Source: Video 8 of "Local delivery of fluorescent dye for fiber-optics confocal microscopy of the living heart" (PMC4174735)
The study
The authors compare two ways of giving fluorescent dye for fiber-optics confocal microscopy of living, arrested, Langendorff-perfused Sprague-Dawley rat hearts: a dye-loaded foam carrier around the imaging probe, and dye in the perfusate as a model of systemic delivery.

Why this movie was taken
It belongs to an added experiment on imaging the microvasculature. The perfusate contains 2 MDa dextran conjugated to fluorescein (40 µg/mL), chosen because dextrans above 40 kDa are reported not to cross the capillary endothelium. The region is right atrial subepicardial working myocardium. Single greyscale panel; bright means fluorescein-dextran. The probe images one plane about 26 µm deep, with a field of about 186 by 130 µm, acquired at 12 frames per second. No clock is printed; the length of the blue scale bar is not stated for the video. Whether the probe is moved during recording is not stated.

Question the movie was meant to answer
What does the perfused high molecular weight dextran label in the right atrial myocardium, and how are the labelled structures arranged?

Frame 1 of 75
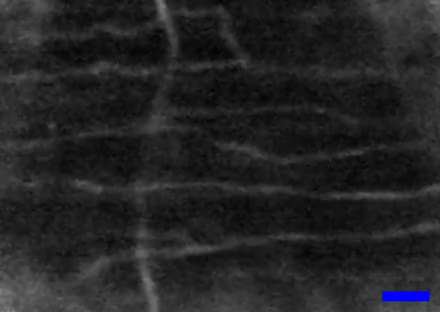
The capillary bed of the right atrial wall is filled with perfusate, and the fluorescein-dextran is tracing its lumens. In rat ventricle, parallel capillaries are linked by occasional connectors running roughly at right angles (PMC5705208), so oxygen has only a short way to diffuse into each cell; atrium is probably built alike. This heart is arrested and fed through the aorta and coronaries. A 2 MDa dextran should stay inside intact endothelium, so the experiment asks whether it marks vessels alone and what architecture they reveal.

The dextran is already confined mainly to thin, roughly parallel tracks, about 3–4 µm wide by the stated field size, a capillary calibre. They lie mostly 12–20 µm apart, and the dark strips between them are probably myocytes, unlabelled because the dextran does not enter them. The fibre axis is therefore inferred from the vessels. One slightly wider vessel crosses almost at right angles, fading midway, probably where it leaves the 26 µm plane; it could be a connecting capillary or a small venule or arteriole. A short oblique branch links two of the parallel capillaries near it. Several capillaries fade or end for probably the same reason. Hazy signal at the margins could be out-of-focus vessels or dextran outside them; one frame cannot separate these, nor show flow.

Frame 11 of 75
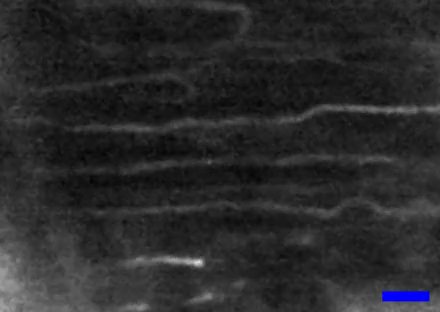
The capillary network itself did not remodel. The whole set of dextran-filled vessels slid together by roughly 100 µm along the inferred fibre axis and nearly 30 µm across it, creeping by 3–5 µm per frame at first, then speeding up to about 30 µm in one frame interval, and hardly moving by the end. Such coherent displacement means tissue and probe moved relative to each other, not that dye advanced through lumens; which one moved cannot be told.

The newly exposed myocardium keeps the same plan: long parallel capillaries with dark strips, probably myocytes, between them. Two capillaries bend sharply across the fibre direction, one making a hairpin, probably cross-connections between neighbouring channels. Before it left view, the transverse vessel became traceable across the field, supporting the earlier idea that its gap was a change in depth; the parallel capillaries appear to meet it, so it may feed or drain them. Short bright segments probably cross the plane obliquely. Haze lingers near the same margin despite the displacement, making a local leak less likely there.

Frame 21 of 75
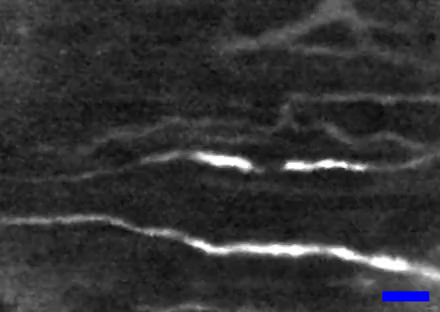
The capillaries again moved as one mechanically coupled sheet, by roughly 150 µm along the fibre axis in jumps separated by a pause, so this is still relative movement of tissue and probe rather than remodelling. The vivid segments of dextran-filled vessel were already bright when they entered view and held steady through the pause, so nothing shows a bolus arriving.

Depth also changed. The long continuous capillary first blurred beyond its bend, then the same stretch became sharp and bright, arguing for an out-of-focus lumen rather than leaked dextran. A neighbour that had seemed to end briefly curved back on itself, so its blind end was probably only where it left the plane. The break between the two brightest segments stayed fixed to the tissue, probably another dip out of plane, though local narrowing is possible.

A right-angled cross-connection links neighbouring channels, two capillaries converge near the bright pair, and a wider, dimmer branched vessel, perhaps a venule, has appeared.

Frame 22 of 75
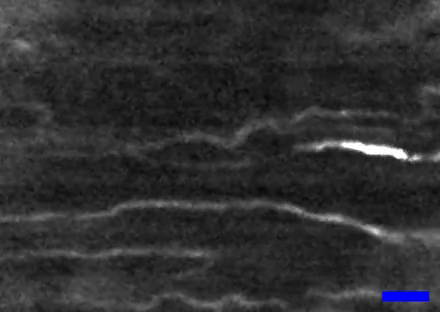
The capillary bed reversed, sliding back about 60–70 µm along the fibre axis in a single frame interval, roughly 83 ms at the stated acquisition rate. That is far too fast for vessel remodelling, so tissue and probe shifted relative to each other again.

The focus changed with the position. The long capillary, vivid a frame ago beyond its bend, is again dim and broad there, much as it looked before the forward jump, when it lay in nearly the same part of the field. The neighbour's fainter continuation, unbroken a frame ago, shows the gap it had before the jump. A plane that cuts the tissue at a tilt explains this repeat better than dextran washing out or a vessel constricting, and it makes such breaks look like dips out of plane rather than narrowing.

The vessels in view have been seen already: the wavy capillary with its side fork, and the one that curves back on itself as a hook. Their unchanged arrangement shows that the layout survives the jump. The strips between remain dark, consistent with dextran staying in the lumens.

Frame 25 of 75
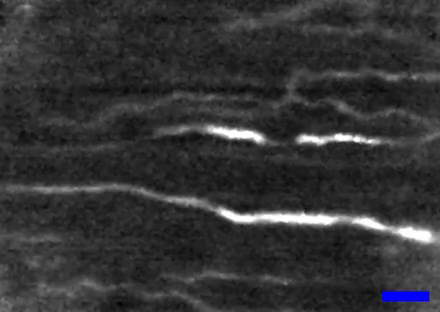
The capillary bed slid back about 60 µm along the fibre axis in roughly a quarter second, speeding up at the end, and brought back the vessels that had just left view. This reversal, with each junction keeping its place relative to the others, fits relative movement of tissue and probe, not vessel growth or contraction of single capillaries.

Focus also reversed. Beyond its bend, the long capillary was first a broad, dim smear, then sharpened into a narrow, vivid lumen, while other capillaries, including the one with the hook, dimmed. Such opposite changes favour uneven tilt through the plane over a new surge of dextran. The gap in the neighbour's fainter continuation briefly closed, and a faint thread now shows between its two brightest segments, so the lumen is probably continuous there, though narrowing is not excluded.

The right-angled cross-connection now joins a parallel channel to a wavy capillary, which converges on the bright neighbour. This shows a linked mesh, not isolated tubes.

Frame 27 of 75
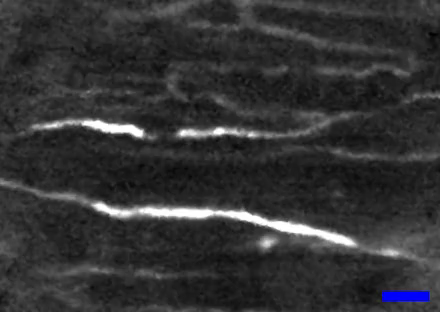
The capillary bed kept sliding the same way, by about 50 µm along the fibre axis in roughly 0.17 s, speeding up in the second half. Junctions kept their relations, so this is still relative movement of tissue and probe.

Focus again changed unevenly. The long capillary's two dim constrictions filled into one vivid lumen, so they were probably dips out of plane rather than lasting narrowings. The cross-connection's upper channel became patchy, while the break between the neighbour's bright segments persists and remains unexplained.

The mesh is clearer. The wavy capillary meets the bright neighbour's continuation at a Y-junction. A second hooked capillary has come into view, well along the fibres from the earlier hook, which has left the field. It has a faint link toward an oblique channel from a wider branch point, which favours a cross-connection over a blind end.

A compact spot beside the long capillary sharpened while travelling with the tissue. It is probably a vessel crossing the plane steeply, though a small dextran deposit is possible.

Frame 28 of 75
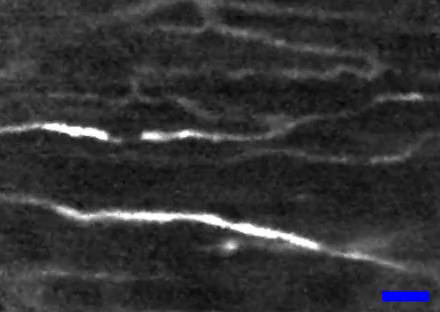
The capillary bed slid about another 16 µm along the fibre axis in one frame interval, less than the average step over the last interval. The vessels, the break between the bright segments and the compact spot all moved together, so this is still relative movement of tissue and probe, with no sign of flow.

The hooked capillary is now a clearer loop. It turns across the fibre direction and joins the oblique channel from the wider branch point, strengthening the reading of a cross-connection over a blind end. In working muscle, such links give blood alternative routes between parallel capillaries.

Another capillary, between the two brightest ones, can now be followed further and curves toward its neighbour as it enters view, though no junction is visible yet. The right-angled cross-connection has faded, probably through a small focus change. The break stayed about 14 µm long between its bright ends, crossed only partway by a faint thread, so it still cannot be assigned to depth or narrowing.

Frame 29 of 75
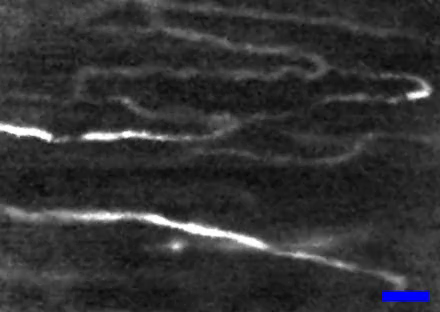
The capillary bed slid about 23 µm farther along the fibre axis in one frame interval, faster than the last step. The vessels and compact spot again moved together, so this is relative motion of tissue and probe.

The newly exposed myocardium shows a tight hairpin in one capillary, most vivid at its bend. One limb runs back faintly to the hooked loop, and the other leads toward the bright neighbour's Y-junction, a stretch that was continuous a frame ago and has now dimmed. Together they probably form a looped route from the wider branch point to the bright channel, although flow direction cannot be read.

A thin, faint thread now spans the break, favouring a continuous lumen, partly out of plane or narrowed. The capillary that curved toward its neighbour straightens into a parallel course, with no junction seen. The long capillary turns sharply where it fades, perhaps into another cross-connection.

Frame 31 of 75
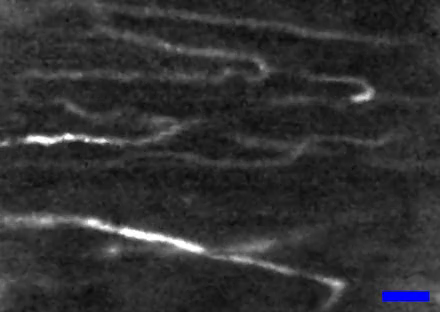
The capillary bed slid about 25 µm farther along the fibre axis in roughly 0.17 s, slower than the last step, with junctions and the compact spot keeping their places relative to one another. This is still relative movement of tissue and probe.

The long capillary does turn sharply across the fibre direction: its second limb is now visible doubling back from the bend, although its destination is outside the view. A hazy oblique vessel beside it has become better defined. It either branches from the long capillary or crosses at another depth, since faint signal also lies on the opposite side, toward the spot.

The capillary between the two bright ones now appears to meet a second, fainter channel at its bend, revising the earlier absence of a junction. A faint thread also continues past the tight hairpin, so that bend may be a branch point. The hairpin's return limb and one end of the long capillary dimmed while the latter's bend sharpened, favouring tilt over dye loss.

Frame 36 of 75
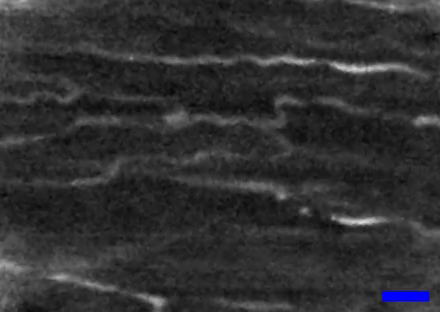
The capillary bed slid about 75 µm farther along the fibre axis over roughly 0.4 s, creeping for three frame intervals, jumping about 40 µm in the next, then slowing. Junctions kept their relations, so tissue and probe were still moving relative to each other.

The tight hairpin is better read as a branch point: the faint thread beyond it has become a clear capillary. That capillary reaches a stepped transverse vessel, with one arm joining a parallel channel and the other angling toward the next one. Such ladder-like links could let perfusate bypass a blocked capillary.

Another newly exposed capillary breaks into a bright tip, an isolated spot and a vivid segment along one course, probably a lumen weaving through the plane. The long capillary dimmed while a distant parallel one sharpened, again favouring tilt over dye loss. The older compact spot faded before leaving view, so a steep vessel is less certain. The oblique vessel also blurred, leaving branch versus crossing unresolved.

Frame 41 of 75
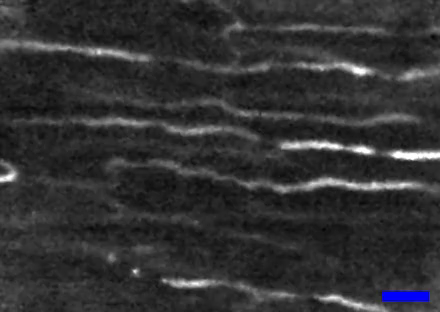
The capillary bed slid along the fibre axis in growing steps of about 5, 7 and 17 µm, jumped about 80 µm in one frame interval, then reversed by about 36 µm. It also moved about 25 µm across the fibres overall. Branches and breaks travelled together, so this is still relative movement of tissue and probe.

The upper limb of the stepped vessel now runs unbroken into the channel beyond, so its earlier gap was probably a dip out of plane. The step itself and its lower arm dimmed, consistent with tilt. The tight hairpin sharpened into a clear U while the thread beyond it grew faint, leaving its status as a branch point uncertain.

Newly exposed myocardium shows another cross-connection, reaching faintly between two parallel capillaries, and a faint vessel converging on one of them. The brightest capillary keeps a break that moves with the tissue, so depth or local narrowing remains possible. The strips between vessels stay dark, with no sign of widespread dextran leakage.

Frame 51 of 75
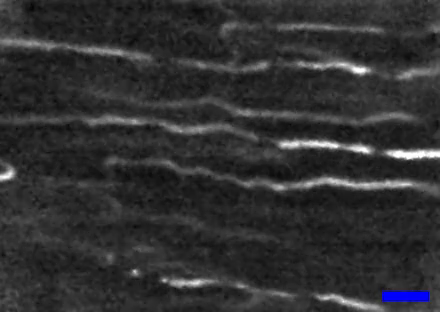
The capillary bed is essentially at rest. Over about 0.8 s its vessels wandered by less than a micrometre, so tissue and probe have stopped sliding past each other, and the arrested myocardium shows no beat.

This pause helps in reading the breaks. The two in the brightest capillary neither travelled nor filled. In resting rat skeletal muscle, red cells cross capillaries at about 240 µm per second (PMC8087980), so at such speeds a dye-free plug would have left. Fixed causes are likelier: a dip out of plane, a local narrowing or perhaps a lodged cell. Steady brightness does not mean stopped flow, because evenly mixed dextran moving through a lumen looks the same.

Below the U-shaped bend's level, faint segments now read as one oblique capillary. The stepped vessel's riser, a weak link dropping from the hooked end of the channel above, reaches it, so the ladder-like connection is still there but probably lies slightly out of plane. The strips between vessels did not brighten, so there is no detectable leak over this short time.

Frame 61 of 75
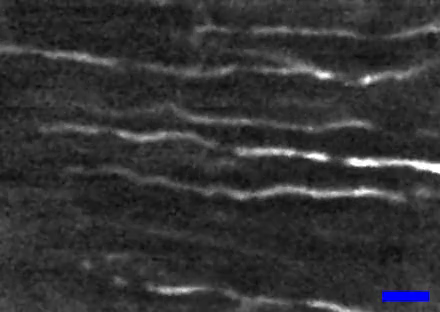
The capillary bed stayed almost still for about 0.6 s, edged forward by 2–7 µm, then slid back roughly 20–24 µm along the fibre axis among its central vessels in one frame interval. The vessels beyond the oblique capillary, imaged last in the scan, shifted only about 13 µm. Because the probe was imaging during motion, this may be scan distortion, so it is not evidence of myocardial shear or a contraction.

Just before the slide, the stepped vessel's riser sharpened as it crossed from the hooked end toward the oblique channel, then vanished, strengthening the reading of a cross-connection near the edge of the plane. Elsewhere a faint limb now clearly joins a brighter capillary at a Y-junction. Just beyond, the lumen is vivid on both sides of a gap holding a faint thread, so it is probably continuous and dips through the plane.

The brightest capillary's break travelled with it unfilled, again arguing against a moving dye-free plug. During the still period the strips between vessels brightened by about 7% while the brighter vessels dimmed by a few per cent. A small depth shift could do both, but slow dextran accumulation is not excluded.

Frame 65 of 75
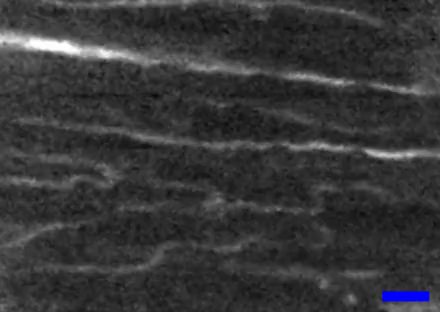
The capillary bed rocked along the fibre axis by about 18 µm one way, 17 µm back and 25 µm forward again, then jumped roughly 75 µm in one frame interval. The gap in the long upper capillary made the whole journey with the tissue, so tissue and probe are still moving relative to each other. The bed is returning toward myocardium imaged earlier.

The tight U-shaped bend came back vivid, with a thread running past it to the stepped vessel, whose riser meets a parallel channel. After the jump the bend is dim, but the thread and riser remain, which again favours a branch point after the earlier doubt. The hooked loop probably reappears too, beside another capillary that steps across the fibre direction.

The newly exposed stretch of the upper capillary is vivid while the looped vessels are faint, so uneven depth is likelier than dye loss. The strips between vessels stay dark, consistent with dextran retention.

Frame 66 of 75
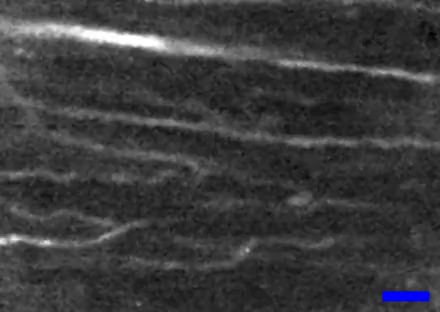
The capillary bed slid about another 35 µm along the fibre axis in one frame interval, roughly half the last jump and in the same direction. The stepped vessel, the hooked loop and the bright segment of the upper capillary moved by similar amounts, so tissue and probe are still shifting past each other rather than dextran advancing.

Myocardium entering view shows a clear Y-junction: a faint, wavy capillary joins a vivid one before the shared channel fades, probably leaving the plane. Its place in the mesh matches the junction seen earlier. It shows parallel channels merging; without flow direction, it could be a split or a confluence.

The hooked loop changed unevenly: one limb sharpened while the other broke into segments, though it was nearly continuous a frame ago, favouring a small tilt over lumen closure. The tight U-shaped bend condensed from a hazy patch into a compact spot, so it is coming back into focus. The strips between vessels are still far darker than the lumens, yet about 40% brighter than when this myocardium was last in view about 3 s ago. Out-of-focus light, a drifting baseline or slow dextran accumulation could each explain that.

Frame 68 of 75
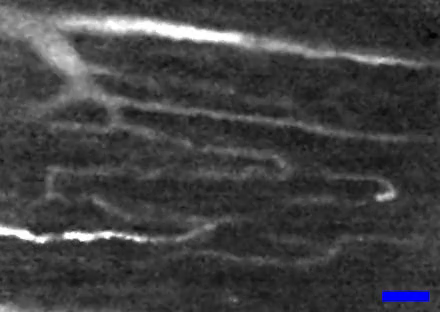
The capillary bed moved about 36 µm farther along the fibre axis in two steps of about 18 µm, each half the last jump. Junctions kept their spacing, so tissue and probe were still sliding past each other while slowing.

The bed now shows a collecting or feeding point: a vessel about 10 µm wide runs obliquely from near the vivid upper vessel and splits into several capillaries. One becomes a long parallel channel, and a short link reaches the oblique channel of the hooked loop. This is the wider branch point seen earlier, perhaps a venule; without flow direction or wall detail, a small arteriole is possible.

The compact spot opened into the tight hairpin with a vivid bend, so it was the bend coming into focus. The right-angled cross-connection also reappeared, reaching toward the wavy capillary. That capillary broke up while the channel it joins became vivid, again favouring tilt. Seeing this familiar layout again shows that the mesh is stable and its links reproducible.

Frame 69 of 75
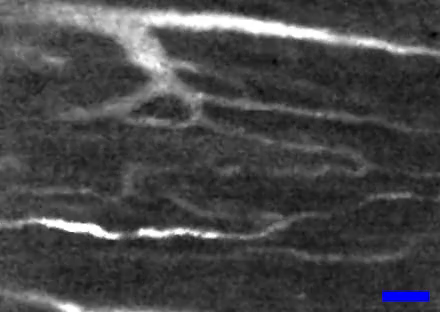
The capillary bed slid about 31–35 µm farther along the fibre axis in one frame interval, faster than either of the last two steps, so tissue and probe are again moving relative to each other.

The wider vessel has come into better focus and now joins the vivid upper vessel openly, so that long channel is probably one of its main branches. Below, the trunk forks both ways along the fibres. The backward limb, a parallel capillary and the short link now nearly enclose a dark island about 20 µm long and 9 µm across, perhaps part of a myocyte. This tight mesh could spread or collect perfusate at one node, but venule versus arteriole remains open.

The limb running back from the tight hairpin, now largely out of view, brightened and nearly reaches the bright channel's Y-junction, supporting the looped route. The right-angled cross-connection blurred meanwhile, which favours tilt. The bright channel's break is now short and bridged by weak signal, suggesting a continuous lumen.

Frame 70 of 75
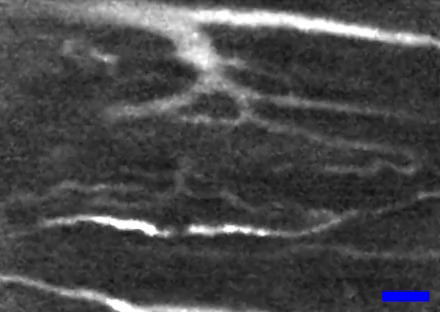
The capillary bed slid about 21 µm farther along the fibre axis in one frame interval, slower than the last step. The wide trunk, hooked loop and bright-channel break moved almost equally, so this is still relative movement of tissue and probe.

More of the wider vessel is exposed beyond the trunk: a broad, hazy stretch runs along the fibres, so the trunk and the narrower, vivid upper channel may both branch from one larger vessel. Its haze is probably lumen lying partly out of plane. Venule versus arteriole remains open.

The bridge across the bright channel's break is weaker again, so the case for a continuous lumen there is less secure. The hooked loop's return limb sharpened while the short spur beside the trunk faded, again favouring tilt. The right-angled cross-connection now has a faint link toward the wavy capillary, supporting a mesh. The dark island persists, with no sign of dextran entering it.

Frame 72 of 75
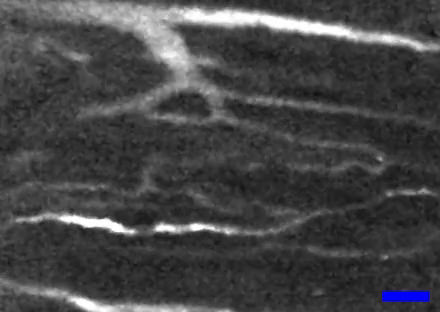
The capillary bed reversed, sliding back about 11–14 µm along the fibre axis in roughly 0.17 s, slower than the last step. The wide trunk, hooked loop and bright-channel break finished with nearly equal shifts, although midway the break had moved about 8 µm while the trunk had hardly moved. That lag then largely disappeared, so it is best explained by the probe scanning during motion, not myocardial shear; the same explanation suits the uneven slide noted earlier.

The hooked loop's bend is now sharp, with a compact bright spot at its turn and perhaps a short thread beyond it, so the bend could also be a branch point. Weak signal again reaches across the bright channel's break; a bridge that comes and goes with movement favours a continuous lumen dipping through the plane, though narrowing remains possible. The faint capillary alongside now curves toward the bright channel, with no junction seen. The dark island is almost closed by capillaries and still excludes dextran.

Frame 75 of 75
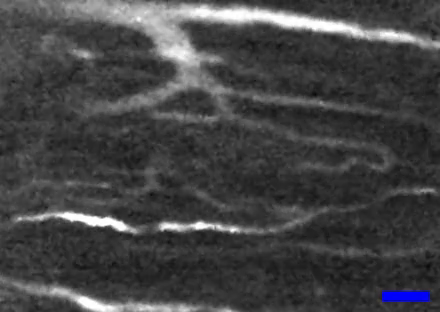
The capillary bed has almost come to rest. Over about 0.25 s most vessels shifted only 1–4 µm, so the changes now mostly reflect small shifts in depth.

The hooked loop's bend has become a smooth, continuous arc without its compact spot or thread, so the earlier suggestion of a branch point there is weakened. The wavy capillary briefly became traceable into the bright channel's Y-junction, supporting that connection. The dark island was momentarily ringed by vessels before part of its border faded, and the spur beside the trunk briefly lengthened into a thin thread, so it is probably another branch. The bright channel's break persists at about 10 µm, shorter than the 14 µm seen on the first visit, which favours depth although narrowing is not excluded.

Throughout the movie, dextran marked a stable network of long parallel capillaries, cross-links, loops and a wider branching vessel. The intervening strips, probably mainly myocytes, stayed much darker than the lumens, but in this same myocardium they are about 40% brighter than 4 s ago while the vessels hardly changed. Retention is therefore likely but not proven; stray light or a drifting baseline could lift the strips, and so could a slow leak. Flow direction, and venule versus arteriole, remain unresolved.

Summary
The right atrial capillary bed held fluorescein-dextran in its lumens throughout about 6.2 s (times assume 12 frames per second). In other work on rat ventricle, parallel capillaries are linked by occasional connectors (PMC5705208), which keeps diffusion distances short and offers alternative routes.

At 0 s, parallel capillaries about 3–4 µm wide met a vessel crossing the fibres. From 0 to 3.3 s, the bed slid mostly along the fibre axis in jumps, pauses and reversals, revealing cross-links, a Y-junction and a hairpin. Junctions kept their relations, so tissue and probe moved relative to each other; vessels did not remodel. The bed was nearly still from about 3.3 to 4.8 s, rocked back and forth, then slid back more than 200 µm. By 5.6–6.2 s, a branching vessel about 10 µm wide had come into focus and a familiar mesh had returned.

The same vessel stretch was sharp in mid-field and broad and dim near the field's edge on repeated passes, so segments brightened and dimmed probably through tilt. No bolus, flow or beat was seen. The arrested heart's vascular layout therefore appeared stable.

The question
The movie answers this clearly for arrangement and partly for labelling. Dextran marks a microvascular network: long capillaries along the inferred fibre axis, mostly 12–20 µm apart, joined by transverse vessels, Y-junctions and loops (frames 1, 27, 41, 66), plus a wider branching vessel (frames 68–75). Frames 27 and 75 show the same Y-junction and mesh about 4 s apart, so the layout is reproducible.

The strips between vessels, probably mainly myocytes, stay much darker than the lumens, consistent with vascular retention. Between those two visits, however, the same strips brightened by about 40% while vessels hardly changed. Out-of-focus light or a drifting baseline could do this, but so could slow leak. Without endothelial or myocyte markers, and with only seconds of recording, the movie cannot prove exclusive intravascular labelling. Flow direction and vessel type remain unresolved.

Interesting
1. The bright channel keeps a break in the same place in the tissue, but its length differs between visits: about 14 µm in frame 27, and 5–10 µm with a weak bridge in frames 68–75. It is probably a dip out of plane (moderate confidence). Pericyte constriction, which narrows rat coronary capillaries after ischaemia (PMC5705208), or a lodged cell is possible. Fast z-stacks with pericyte and leukocyte labels would separate these.

2. The wider vessel feeds or drains several capillaries from one node (frames 69–75). The branching is fairly certain; venule versus arteriole is not. A timed dextran bolus would show filling order, and smooth-muscle actin staining would help identify the wall.

3. Hairpins and loops link neighbouring channels (frames 41, 66, 75). They could reroute perfusate around a blockage, or be slack that straightens when the atrium stretches; both are guesses. The bends are clear, but some connections depend on focus. Three-dimensional reconstruction at several filling pressures would test the slack idea, and bead tracking before and after blocking one capillary would test rerouting.

